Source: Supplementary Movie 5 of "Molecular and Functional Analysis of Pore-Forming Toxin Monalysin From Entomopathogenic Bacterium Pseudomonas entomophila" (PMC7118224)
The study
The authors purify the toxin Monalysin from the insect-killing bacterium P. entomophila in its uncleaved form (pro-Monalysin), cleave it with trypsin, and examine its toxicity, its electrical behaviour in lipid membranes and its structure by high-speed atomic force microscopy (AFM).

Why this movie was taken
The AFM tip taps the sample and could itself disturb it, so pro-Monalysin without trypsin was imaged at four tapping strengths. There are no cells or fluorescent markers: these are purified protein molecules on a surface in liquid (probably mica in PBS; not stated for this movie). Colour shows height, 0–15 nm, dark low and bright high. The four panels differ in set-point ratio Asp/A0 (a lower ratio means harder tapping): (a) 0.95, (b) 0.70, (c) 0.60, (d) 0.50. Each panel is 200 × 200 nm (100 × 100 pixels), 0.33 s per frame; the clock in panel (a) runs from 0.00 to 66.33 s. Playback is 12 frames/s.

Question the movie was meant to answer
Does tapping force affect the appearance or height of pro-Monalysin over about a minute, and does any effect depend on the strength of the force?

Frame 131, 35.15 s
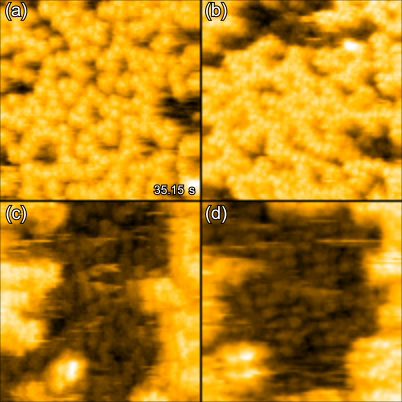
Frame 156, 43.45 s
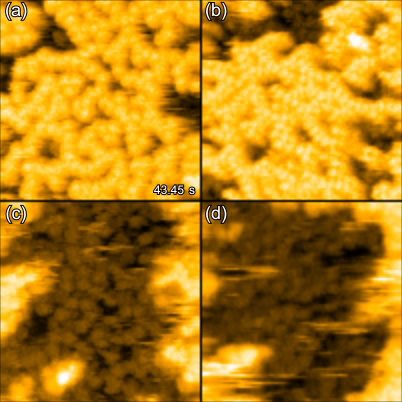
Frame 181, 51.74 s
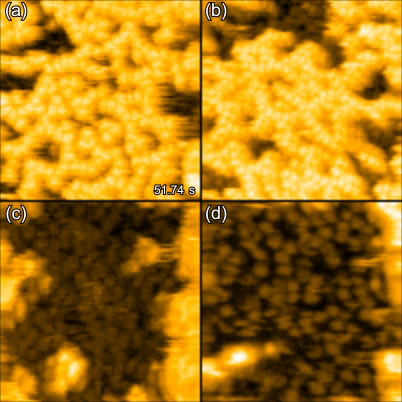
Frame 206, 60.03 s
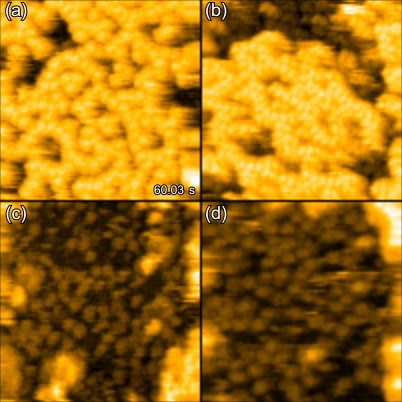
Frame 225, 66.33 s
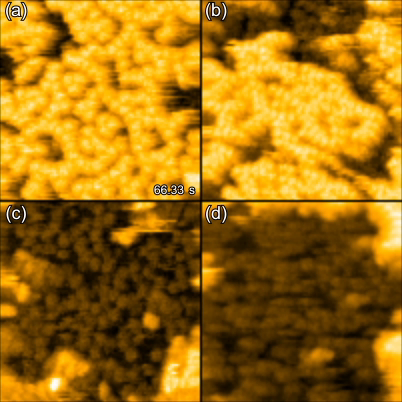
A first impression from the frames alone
A few single-unit-sized raised particles stay on the stripped floor, and one appears to step by about one unit spacing. Seen: after the clump in (d) is lost, three small lumps, higher than the floor but lower than the original layer, recur at nearly the same places in successive sampled frames. The middle one shifts by roughly 14 nm (my estimate) between frames 207 and 213 while the other two stay, so field drift does not explain it. (c) keeps a similar fixed lump from about frame 196. Inference: these could be unsplit or re-paired oligomers, or displaced upper discs docked on lower ones, and the shift could be a hop between neighbouring docking sites. The notes mention the (c) lump but not the set in (d) or the step.

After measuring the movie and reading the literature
Leftover toxin lumps; one moves a disc's width
After a hard-tapping AFM tip strips most of a toxin layer, three taller lumps stay on the thin floor in one field, and one of the three abruptly moves about one disc width while the other two stay put.

Hard tapping splits pro-Monalysin, two stacked discs, and in panel (d) leaves a floor of single discs. The first reader saw three taller lumps on it and one apparent step. What the lumps are made of, what lies under them and what moves them could not be tested here. The lumps and the step are real.

All three persist frame after frame: the middle from about 164, the top from 187, the bottom from 190, before the clump finally goes at about 201-203. One of three steps. Between frames 210 and 212 the middle lump moves 12.9 nm, caught part-way in 211, while the other two shift about 1 and 3 nm. Its height is unchanged, so replacement by another lump is unlikely.

Several results speak against a tidy hop between docking sites. The same lump jumped 12 nm at frame 192 and came back, and it drifted about 20 nm sideways. Two large steps cannot show a grid, and Movie 6 steps have no bump at the disc spacing. The mover is 1.57 discs tall. The still lumps, and the one in (c), are 1.9-2.2, against 2.6 for an intact unit. So the lumps that look like stacked pairs are not the one that steps. Nearest-disc and vacated-site tests did not decide whether it sits in the floor or on it.

Such moves are rare. None of 7 tracked lumps in (c) made one. In Movie 6, cleaved toxin under hard tapping, raised lumps are common, about 23-31 per frame, but only 3 of 69 tracks show a single lump moving 7-10 nm once each event is checked by eye; 12 of 15 automatic events were false. In Movie 4, after trypsin, there were none in 36 tracks. The three Movie 6 movers are 2.05, 1.58 and 1.43 discs tall, so a low, mobile lump is not unique to panel (d). With so few, that is only a lead.

The authors call similar spots adsorbed debris and already describe moving molecules and rebinding units. The image of Supplementary Fig. 7, which shows this experiment, would not open. Splitting, wobble and partner-swapping of stacked rings are known for the proteasome alpha7 ring.

My reading: leftover, loosely held particles on a mobile floor, shifted by heat or the tip (about 70%). Disc-on-disc hopping is about 12%. Re-imaging the same lumps at lower force and higher magnification would decide.

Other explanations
1. Disc docked on a disc, hopping between sites (reader's idea), about 12%. FOR: T, B and the (c) lump are 1.9-2.2 discs tall; one of the 3 Movie 6 movers is 2.05. AGAINST: M is 1.57 and the other two Movie 6 movers 1.58 and 1.43. M's nearest floor disc is 13.2 nm away against 12.2 disc to disc, which fits a place in the floor equally well; but T (17.3) and B (16.6) are further from any disc, so lump width or masking affects this test and it decides nothing. No steady disc appears at the vacated site, which is also indecisive on a mobile floor. Steps do not cluster at the disc spacing: M has 2 frame-to-frame steps above 6 nm, and Movie 6 steps show no bump at 11 nm.

2. The tip pushes M, about 15% as main cause; overlaps with the best explanation. FOR: hardest tapping; move along the slow scan axis; part-way in 211; cut mid-scan in 205. AGAINST: M also went back and sideways; T and B stayed.

3. One lump lost and another gained, about 3%. AGAINST: same height, intermediate frame. Movie 6 does show such losses and gains (frames 164 and 113), so at 0.33 s sampling it is not impossible.

4. Drift, scan jump or splice: excluded by T and B.

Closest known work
Nearest outside the source: PMC5684232 (opened in passages), HS-AFM of the proteasome alpha7 double ring. Same: double rings fall to half height on the surface, stacked rings wobble, dissociate and reassemble, sometimes with a different partner, and complete dissociation is blamed on the tip. Differs: sparse particles, no lumps on a dense disc floor and no lateral move. Source PMC7118224 (opened): mobile molecules, unit rebinding, leftover lumps called debris.

Left as new: tracks and relative heights of 3 lumps after force stripping, and one 12.9 nm relative move.

Abstract only, not opened: PMC6255864 (annexin-V mobility by HS-AFM), PMC3182943 (Monalysin discovery).

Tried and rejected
Withdrawn: my earlier statement that several Movie 6 lumps make disc-sized moves rested on a detector whose events I had not looked at. A drift-corrected rerun gave 15 events. By eye only 3 are one isolated lump moving (frames 33, 91, 197). The other 12 are a brightest point switching within a group, debris arriving beside it, a lump vanishing or appearing (164, 113), or the clock text. All 4 Movie 4 events are also false: 3 at the cut to the title card, 1 beside a group. The same detector finds M's known move.

Other: first tracker failed; second mis-tracked M before frame 195, replaced by a check. Step clustering not supported (linking weak for long steps). Nearest-disc and vacated-site tests inconclusive. Searches for second-layer hopping and double-ring removal gave nothing closer.

